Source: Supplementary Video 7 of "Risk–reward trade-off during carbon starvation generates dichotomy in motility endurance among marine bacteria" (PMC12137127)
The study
The authors grow 26 marine isolates (18 species) in carbon-rich marine broth, wash them into medium without carbon, and use video microscopy and cell tracking to measure swimming before and during about 2 days of starvation.

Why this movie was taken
It is an example of the before-starvation condition, for Aestuariibacter sp. A3R04 in 50% marine broth. Unlabelled cells were filmed by phase contrast at ×20, mid-plane in a 1 mm deep chamber; no fluorescent marker is described. The single square panel covers 0.65 mm × 0.65 mm, recorded at 25 frames per second and shown in real time; no clock or scale bar is visible. In the paper's tracking method, the median image is subtracted as background. Coloured lines appear to be cell tracks and the numbers track identifiers; the caption does not explain either. Any visible drift was removed only in later analysis, where cells averaging below 12 µm/s counted as non-motile.

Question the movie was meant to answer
Do cells of this strain swim in carbon-replete medium, what fraction of them, and how do their paths look?

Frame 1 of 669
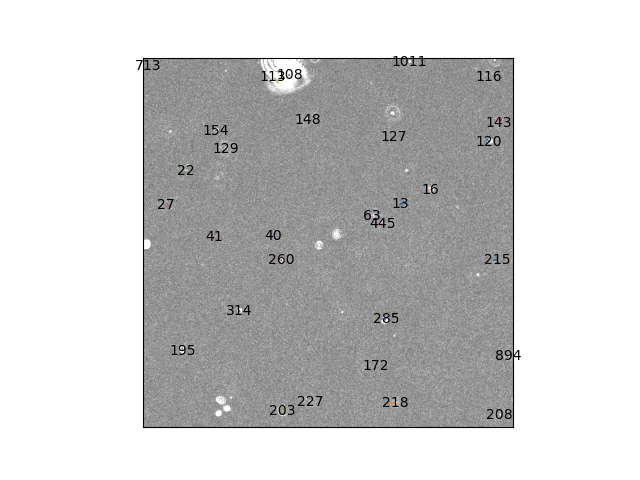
The system is a suspension of Aestuariibacter, a marine gammaproteobacterium, in carbon-rich broth. Its relatives typically swim with a polar flagellum: an ion-driven motor in the envelope, often sodium-powered in marine bacteria, rotates a helical filament, and chemotaxis signalling controls when the motor switches direction. In other polarly flagellated marine bacteria this gives runs and reversals, sometimes with a flick that reorients the cell. Swimming lets cells reach nutrient patches but costs energy and protein, so the study asks whether cells keep paying once carbon is gone. This movie gives the fed starting point: how many cells swim, and along what paths.

The cells are sparse, small phase-contrast points, far enough apart to move largely independently. Mid-plane in a 1 mm chamber, they are also far from walls that could trap them or bend their paths. Ringed spots are probably cells or particles out of focus. The largest bright body, at the field edge, is probably an aggregate or debris, but the smaller bright discs could equally be single cells well out of focus. The tracks are barely more than dots, and some identifiers have no obvious cell beneath them, so labels cannot serve as a cell count. One frame cannot separate swimming from Brownian motion or drift; if median subtraction was applied here, immobile cells may also be hidden.

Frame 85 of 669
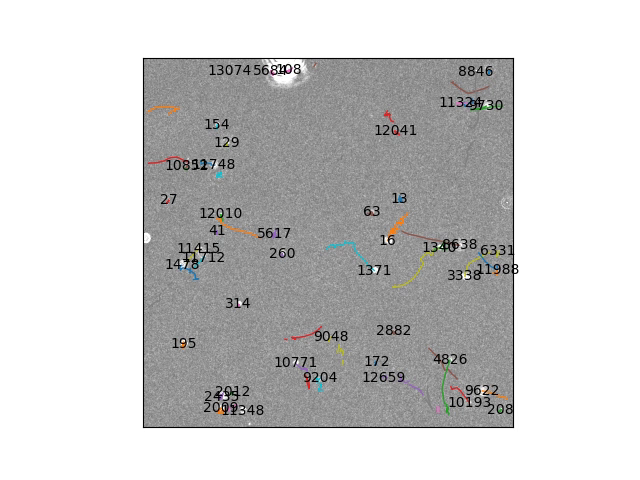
Many of the fed cells are actively swimming. In just over three seconds, several have travelled 100 µm or more along gently curving runs; cells 1340 and 285 average roughly 50 to 65 µm/s, far too fast for Brownian motion. Cell 227 runs out about 50 µm, backs up along nearly the same line and sets out again, which fits motor reversals, as in other polarly flagellated bacteria; sharp bends elsewhere may be flicks, but the flagella are not visible. Cell 16 instead holds one direction throughout, covering nearly 120 µm at about 35 µm/s. Its jagged trail appears as the cell swells out of focus and never takes it backward by more than a few micrometres, so it reflects uncertain localisation rather than reversals.

A second group (314, 27, 260, 129) only shifts together by about 10 µm, so these are non-motile cells or particles carried at about 3 µm/s by drift.

The two central bright bodies move independently and cell 1340 briefly swells into a bright disc, so some bright discs are swimmers out of focus. Cells leaving focus also fragment tracks, so identifiers cannot yet give a motile fraction.

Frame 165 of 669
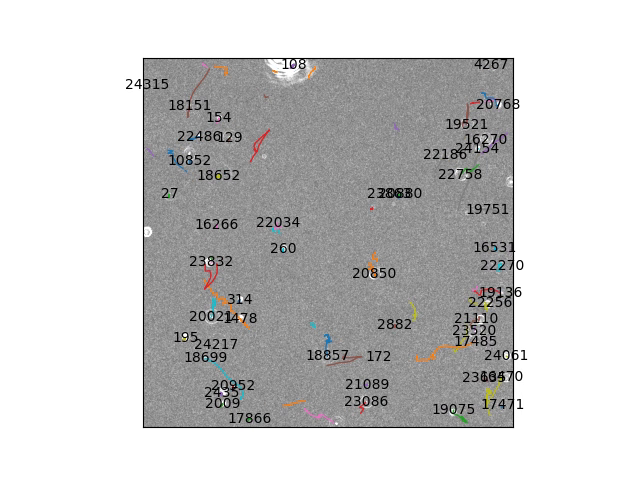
The fed population keeps swimming with no slowdown, and individual cells explore space very differently. Cell 16270 makes a long, gently curved run, covering nearly 150 µm in about two seconds (roughly 70 µm/s). Cell 11748 runs out, bends and turns back close to its own path, again pointing to a motor reversal. Cell 1478 first works within a short stretch, then turns sharply and runs about 150 µm at roughly 65 µm/s before starting to back up along its line. Reversal timing could explain such shifts: frequent reversals of similar length cancel out, while longer intervals carry a cell onward.

Cell 16 keeps creeping forward along its original direction at only about 20 µm/s while swelling into a ring. It is probably swimming partly in depth or more slowly; the fine zigzag on its trail is about as wide as the ring, so it is mostly localisation error.

Cells or particles 314, 27, 260, 129 and 2882 drift together by about 10 µm again. None starts swimming, so they remain a distinct non-motile group on this timescale.

Cell 16's position is taken over by identifier 20850, probably the same cell renamed, and numbers now exceed 24,000, so identifiers greatly overcount cells.

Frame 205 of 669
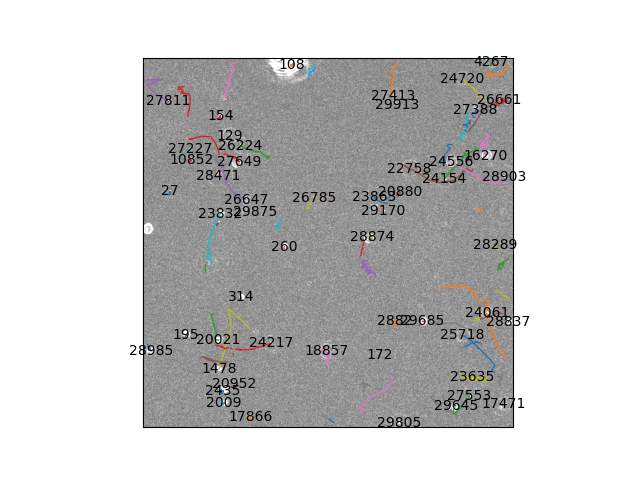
Fed cells turn back sharply and then commit to long runs. Cell 1478, at the end of its previous run, backs up along its old line, turns through well over 90°, then swims about 100 µm nearly straight at roughly 80 µm/s. A reversal followed by a flick would fit this sequence, though the flagellum itself is unresolved. The cell that had been creeping forward as 16 and 20850 also reverses, at the start of this interval, and swims about 70 µm back at roughly 40 µm/s while still a defocused ring, now labelled 28874. Its direction, not its machinery, has changed, so a slow advance need not mean a failing motor.

Others hold one direction: 24217 covers about 100 µm in 1.6 s, and 22758 sweeps a broad arc at similar speed, while 18857 shuttles along a short line in legs of roughly 15–25 µm.

Cells or particles 314, 27, 260 and 129, joined by 154 and 195, drift only about 4–5 µm together, near 3 µm/s and well below the 12 µm/s cutoff.

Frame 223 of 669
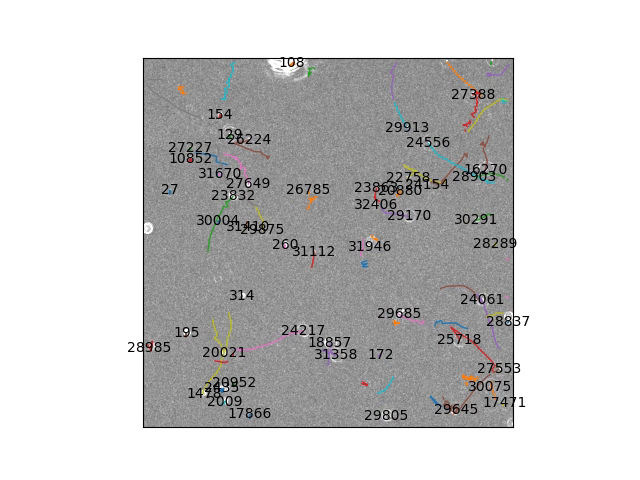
The fed cells are still swimming fast, and several now commit to a single direction. Cell 1478 holds the heading it took after its sharp turn, covering about 50 µm in 0.72 s (roughly 70 µm/s), so that turn launched a sustained run. Cells 29913, 24556 and 24217 also run at about 60–80 µm/s without an obvious reversal, consistent with steady flagellar rotation in one sense.

Cell 22758 ends its arc by backing up about 20 µm and then turning outward again, so two quick reversals, not a stop, hold its net displacement to about 15 µm. Cell 26785 makes a small tangle, more like frequent reversals. Cell 28874 ends its run and makes little headway, staying within about 15 µm as a bright ring that is renamed 31946.

Cells 24217 and 29170 end as defocused rings, as expected for swimmers moving in depth, so these speeds may be underestimates. The non-motile group again shares a drift of about 3 µm/s.

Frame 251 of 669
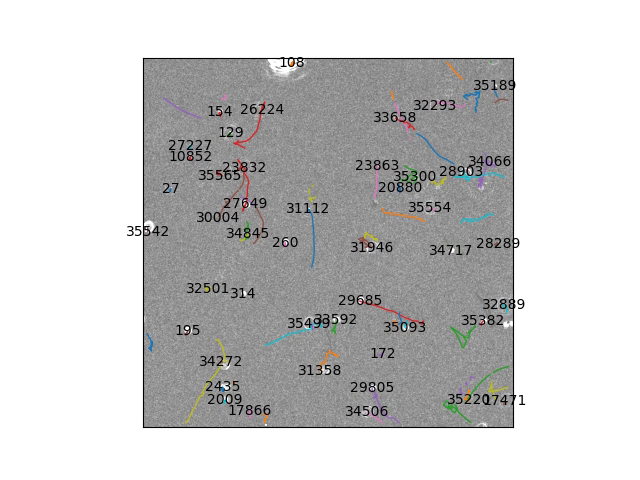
The fed cells keep moving by turning runs on and off, and cell 26224 shows this most clearly: it swims in along one line, stops at a sharp hook, then departs on a new heading for roughly 80 µm. This fits a motor reversal followed by a flick. Cell 25718 makes a Z of roughly 40 µm legs, so the same switches at shorter intervals give little net travel. Cells 29685 and 31112 instead run about 70–80 µm in 1.1 s, and 1478 continues its straight run out of the field.

Cell 24217 finishes its long run and then backs about 20 µm along its own line, probably renamed 35499, as a motor reversal would make it do. Cell 31946 shuttles as a ring, out about 25 µm and back again, so its motor still drives it although it goes nowhere.

Cell 29170 appears to keep swimming as a defocused ring, then sharpens as 34717 at roughly 80 µm/s, so lost tracks need not mean stopped cells. The non-motile group still drifts at 3 µm/s.

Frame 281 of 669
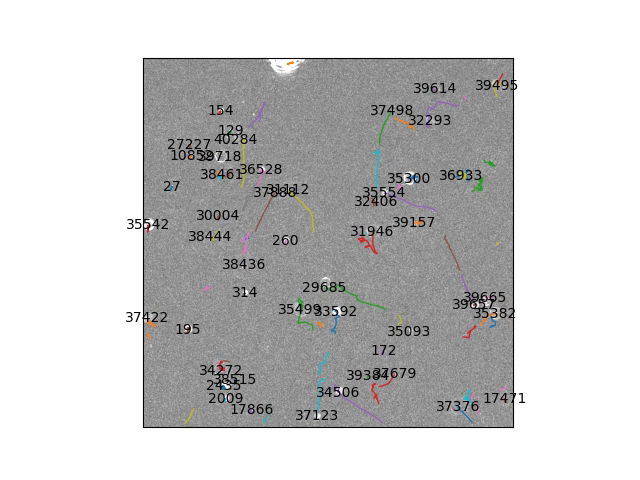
The fed cells keep mixing long runs, reversals and local shuttling, and one cell now stops altogether. Cell 31112 halts about 0.6 s into this interval, within a frame or two of swimming at roughly 75 µm/s. The same sharp point with its faint diffraction ring then stays in place, moving only with the drift, where no particle lay before it arrived. Its ring keeps its size, so it has not swum off in depth: propulsion itself has ceased, perhaps because the motor paused.

Cell 26224 turns at the end of its 80 µm run and swims at least 40 µm back almost alongside its outgoing path. A near-180° reversal after the earlier sharp hook fits the run-reverse-flick cycle known from other polarly flagellated marine bacteria, in which a flick follows only every second motor switch; one cell cannot establish that pattern here.

Cell 23863 continues as 37498 on a gently curving run of about 100 µm (roughly 80 µm/s), and 34717, renamed 37724, holds a similarly fast straight run. Cell 34272 finishes its run and becomes a tight tangle, while 31946 still shuttles locally. The non-motile group drifts at 3 µm/s as before.

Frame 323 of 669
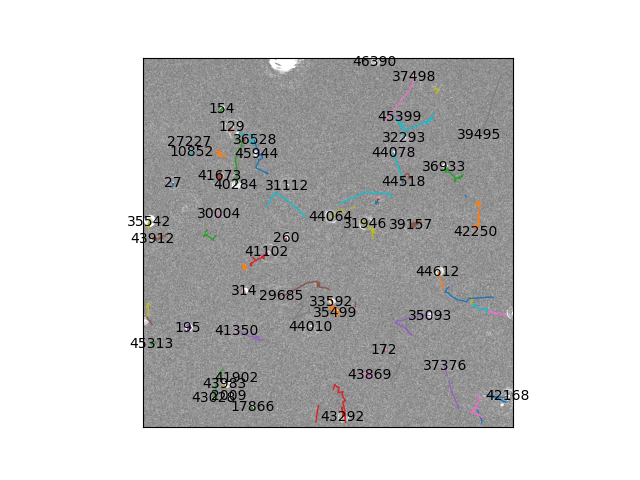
The fed cells still swim fast, and sharp turns interrupt most runs without visibly costing them speed afterwards. Cell 35093 swims about 25 µm, turns through roughly 130°, then runs over 60 µm at about 75 µm/s. Cell 37888 likewise leaves a turn of about 100° at roughly 80 µm/s. The motor probably changes rotation sense, with a flick reorienting the body between a straight reversal and a forward run; such quick recovery argues against a long pause in these cells.

Cell 31112 is the exception. It stays stopped throughout these 1.7 s, a single sharp point creeping at about 4 µm/s with the surrounding fluid, so a reversal too fast to resolve cannot explain it. A paused or locked motor, or a temporary loss of drive, could.

Other cells bend gradually: 35554, probably continuing as 44064, sweeps about 100 µm in 1.7 s, while 39495 runs nearly straight at about 55 µm/s. Cell 31946 swims some 25 µm as a ring and turns back, so reversals keep its net travel small. The passive group still drifts near 3 µm/s.

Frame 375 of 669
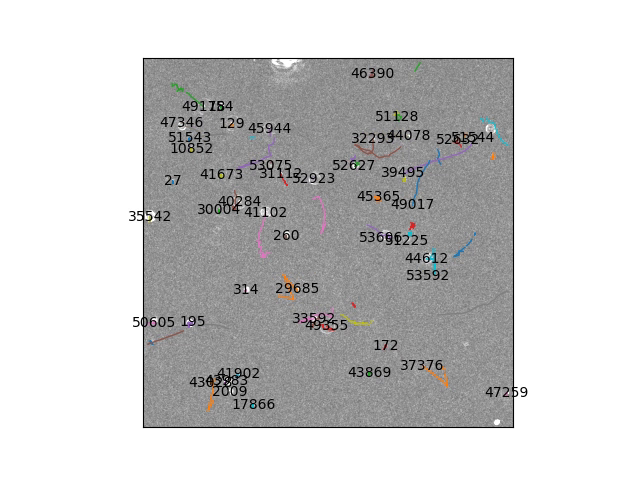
The fed cells keep alternating between local searching and fast runs over these two seconds, and the stopped one restarts. Cell 31112 leaves its resting place at about 14.4 s, after roughly 3.7 s without propulsion, and moves some 15 µm at about 30 µm/s before pausing again briefly. Its drive can therefore be switched off and on within seconds, so an immobile fed cell is not necessarily dead or without a flagellum.

Cell 41102 leaves a tight tangle and curves away for about 65 µm at roughly 60 µm/s, probably because the interval between motor switches lengthened. Cell 35093 extends its earlier straight run by over 100 µm (about 80 µm/s), with no sign of tiring.

Cell 44064 curves into a sharp V and swims back out, then carries on as a defocused ring; cell 37376 also makes a V and leaves at about 55 µm/s. Both fit motor reversals, perhaps with a flick. Cell 44612 only shuttles along a short line, and 31946 advances about 50 µm as a ring at roughly 30 µm/s. Particles or cells 314, 27, 129 and 260 still only drift at 2–3 µm/s.

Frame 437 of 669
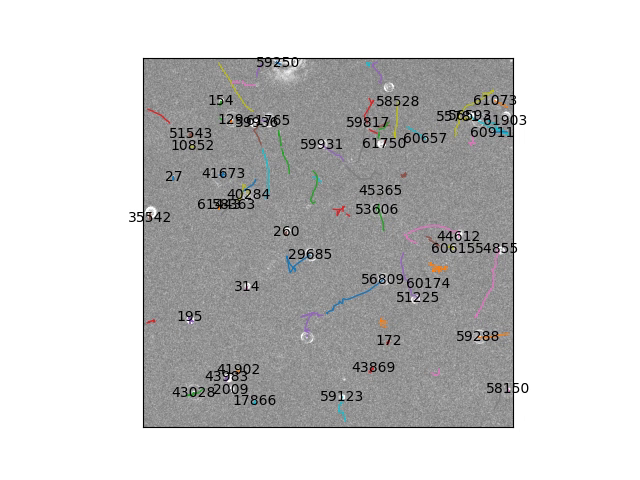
The fed cells are still moving between local shuttling and sustained runs. Cell 44612, which was only shuttling, breaks out through a few sharp turns into a broad arc of roughly 100 µm. Cell 56809 goes from a jagged start to a nearly straight run at about 70 µm/s. The reverse also occurs: 29685, a straight runner earlier, now zigzags in short legs and nets only about 65 µm. This supports phases of one behaviour rather than fixed cell types, probably set by how often the motor switches. Cells 41102 and 54855 hold runs of about 100 µm at 60–65 µm/s, so long runs need not be brief escapes.

Cell 31112, newly restarted, turns twice and then runs about 75 µm at roughly 55 µm/s, leaving nothing behind where it had rested. It was therefore a swimmer that had stopped, not a passive particle, and it regains nearly the speed it had before stopping. Cells or particles 314, 27, 129 and 260 only drift, near 3 µm/s.

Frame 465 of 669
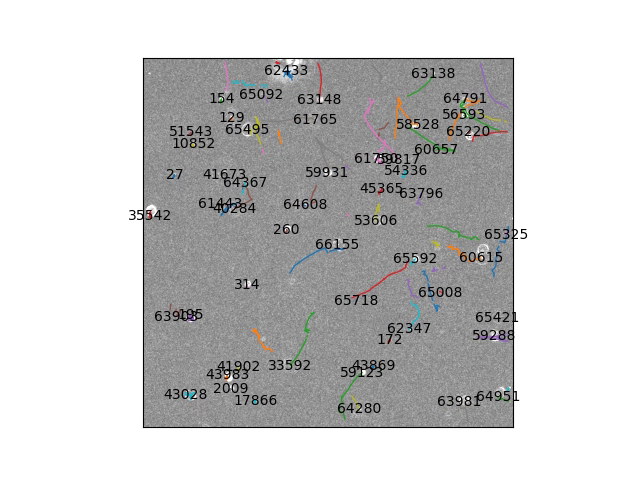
Fed cells reverse sharply in this interval, losing little time at the turn. Cell 59931 swims in, turns back at a narrow V and is moving at about 80 µm/s within roughly 0.2 s. Cell 58528 makes a similarly tight V, and 60657 runs about 50 µm, then returns close to its own line at a similar or higher speed. Such near-retracing fits a simple motor reversal without a large flick: a polar filament that had pushed the cell would now pull it, or vice versa, though the flagella remain unseen.

Cell 29685, zigzagging a second ago, extends its last leg into a run of about 100 µm and is then renamed 66155. It has therefore gone from running to zigzagging and back, strengthening the case for phases within one cell. Cell 63148 holds a straight run at about 75 µm/s, while 44612 seems to finish its arc as an unlabelled, defocused ring.

Cells or particles 314, 27, 129 and 260 still only drift, near 3 µm/s.

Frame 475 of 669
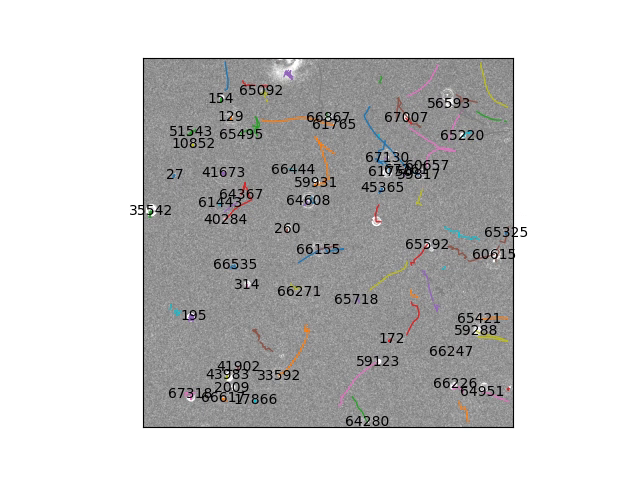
Several fed cells switch direction while others carry long runs onward, all within 0.4 s. Cell 66155, formerly 29685, turns at the end of its 100 µm run and swims about 35 µm back almost along its own line (roughly 80 µm/s), as a simple motor reversal would produce. Cell 59931 keeps running briefly after its V, then turns sideways and makes little headway, so successive switches can be well under a second apart.

I placed 60657 among the near-retracing cells, but its longer return now diverges by about 45° from its incoming line, better matching a reversal with some reorientation, perhaps a flick.

Cells 61765 and 59123 run steadily at about 85 µm/s. Cell 63148 probably continues as 66867 near 70 µm/s, and 65592 appears to extend an expiring earlier trail, again stretching one run across two identifiers.

Cells or particles 314, 27, 129 and 260 barely move, consistent with slow drift.

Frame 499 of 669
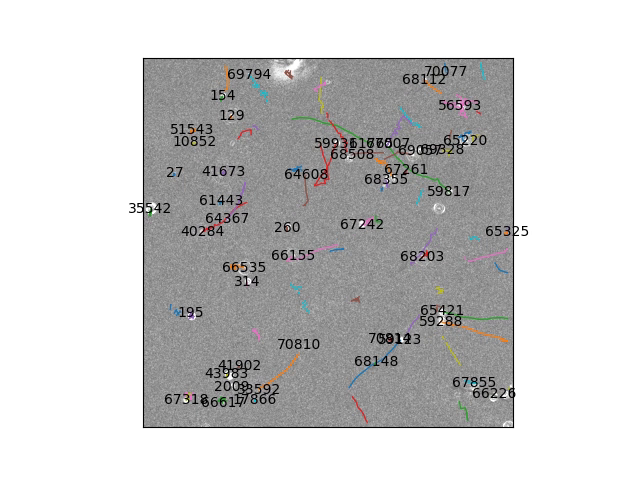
Fed cells follow closely spaced turns with sustained fast runs. Cell 59931 shows this best: its brief sideways leg ends in another sharp turn, then it runs about 65–75 µm back toward where it came from at 70–80 µm/s, closing a narrow triangle. Two motor switches in quick succession would produce this, probably with some reorientation, and would explain its earlier lack of headway without any loss of propulsion. Cell 66155 also carries its reversal into a longer run, averaging just under 50 µm/s.

Cell 59817 adds about 60 µm and 61765 continues at roughly 75 µm/s. Cells 65421 and 59288 run side by side on converging paths at about 65–70 µm/s, with no clear sign that one deflects the other.

Cell 65592 loses its label but apparently swims on as a defocused ring at about 75 µm/s. By contrast, 67242 barely advances, perhaps reversing often or moving in depth. Cells or particles 314, 27, 129 and 260 still only drift slowly.

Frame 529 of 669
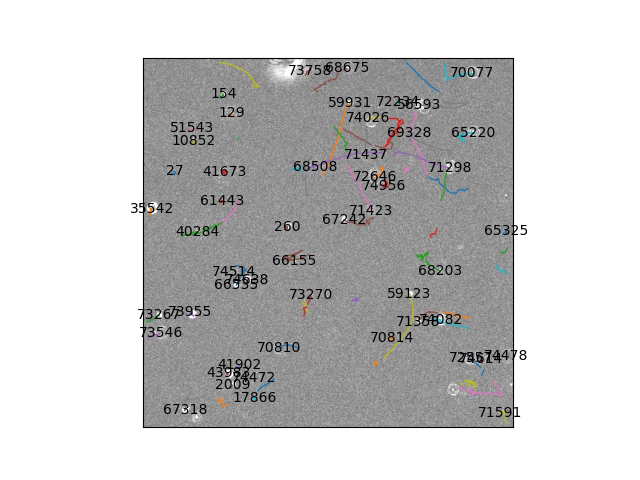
Fed cells hold fast runs while others net almost nothing by reversing. Cell 59931 turns its narrow triangle into a straight run of about 75 µm (just over 60 µm/s), 59123 curves smoothly for about 85 µm (roughly 70 µm/s), and 71423 runs straight at about 80 µm/s, so motors probably rotate in one sense for a second or more. Cell 66155 goes the other way: its long run gives way to back-and-forth legs of roughly 15–30 µm, turning about every 0.4 s. That again fits more frequent motor switching within one cell. Cell 67242, which barely advanced before, now creeps about 30 µm along a jagged path.

The converging swimmers 65421 and 59288 come within about 15 µm of each other but remain two bodies. The upper one, renamed 71358, then swims away from the brighter disc, 74082, and they are about 35 µm apart by the end, so the close pass leaves both still moving separately.

Particles or cells 27, 129 and 260 only drift. Position 195 is renamed 73955, while label 314 is lost as 66535 comes close.

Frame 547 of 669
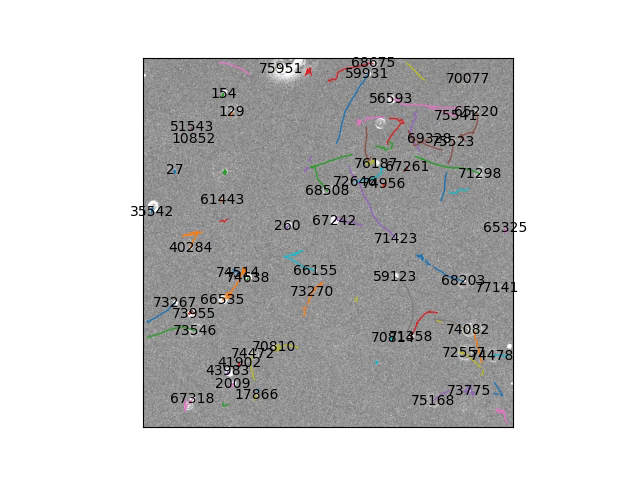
Several fed cells leave local searching and begin directed runs within 0.72 s, most clearly 68203, which moves from a tight tangle into a nearly straight run at about 60 µm/s. Cell 66155 ends the back-and-forth legs I described last time and also advances about 40 µm, while 66535 comes out of its own tangle at roughly 50 µm/s. Longer intervals between motor switches would produce this without any change in thrust.

Cell 68508 bends by just over 100° and then runs at about 65 µm/s, probably after a reversal with a flick. Cells 71423 and 59931 extend existing runs at 80–90 µm/s, and 56593 and 71298 hold nearly straight paths at about 70 µm/s.

Cells 71358 and 74082 continue apart in different directions, the first curving away and the second running at about 65 µm/s. Cell 67242 still advances slowly, near 20 µm/s, but above the motility cutoff. Cells or particles 27, 129 and 260 shift only 1–2 µm.

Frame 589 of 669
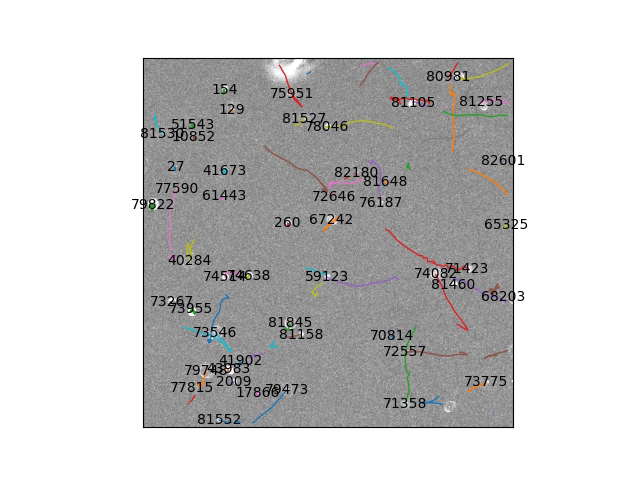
Fed cells are again pairing long runs with near-complete reversals. Cell 68508, which had just bent by over 100°, now turns back by roughly 160° and runs about 120 µm at nearly 90 µm/s. A sharp bend followed by a near-reversal resembles 26224's sequence, so the run-reverse-flick cycle gains support, though two cells do not establish it. Cell 75951 swims about 75 µm away from the bright body, then begins to back up along its own line, as a motor reversal would make it do.

Cell 78046 sweeps a shallow arc of about 110 µm, 59123 bends gradually into a run of about 120 µm, and 74082 and 71358 run apart at about 70 µm/s, confirming two swimmers. I described 67242 as slowly advancing, but it goes out and back over about 20 µm, so reversals probably limit its net travel. Cells or particles 154, 129, 27 and 260 still share a drift near 3 µm/s.

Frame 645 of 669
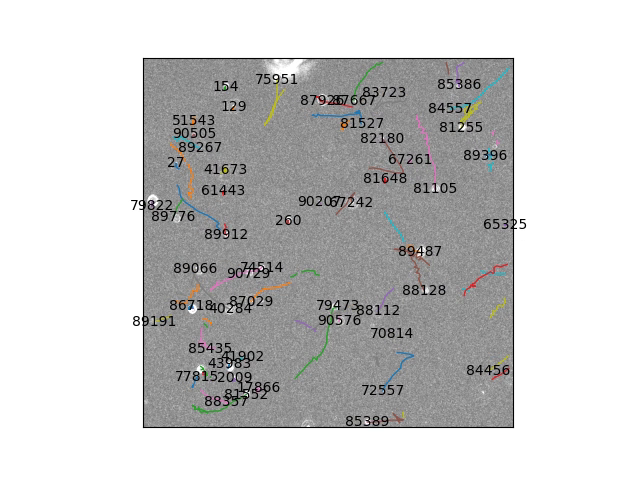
The fed cells still combine long runs with quick turns, and neither has visibly faded after nearly 26 seconds. Cell 79473 travels about 175 µm in 2.2 s, roughly 77 µm/s on a gently curving path, so its motor probably holds one rotation sense throughout. Cell 82180 turns through about 120° and leaves at about the speed it arrived, near 70 µm/s, consistent with a reversal plus flick.

Cell 75951 backs toward the bright body, swims away, then reverses and returns. Nutrients leaking from that body could bias its switching, but one cell is no evidence for chemotaxis.

Cell 67242 runs nearly straight for about 55 µm at only about 40 µm/s, then turns sharply and backs some 20 µm at about 30 µm/s. So it also reverses like the others, but even between turns it travels slowly in the plane, either swimming more slowly or obliquely in depth.

Cells 76187 and 74082 meet and their labels change; 76187 probably runs on as 88128. Cells or particles 154, 129, 27 and 260 still drift at 2–3 µm/s.

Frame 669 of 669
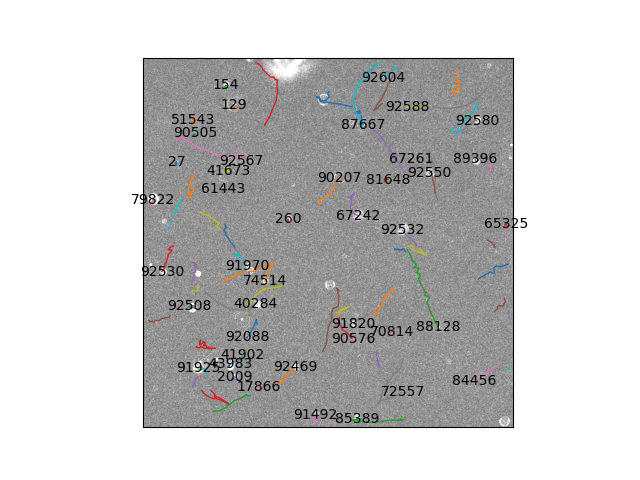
The fed cells end the movie as they began, swimming fast and reversing readily. Cell 81105 runs outward at about 65 µm/s, then, probably renamed 92550 at the turn, retraces nearly the same line at the same speed, as a simple motor reversal would make it do. Cell 88128 holds its heading at roughly 70 µm/s, and 92532 leaves a tangle at about 60 µm/s. Cell 79473 probably ends its long run as a defocused ring that shifts some 10 µm forward and back, by reversing or swimming in depth.

Cell 75951 bends past the bright body and leaves the field, weakening my suggestion of attraction. Cell 67242 keeps moving away from its last turn at about 25 µm/s.

Particles or cells 154, 129 and 260 still drift near 3 µm/s. Across nearly 27 seconds, sustained swimming is clear. At sampled moments roughly half of the identifiers that could be followed for a second moved faster than the 12 µm/s cutoff, between about 40 and 55%. This is only a rough motile fraction, because defocus and renaming fragment tracks and some passive objects may not be cells.

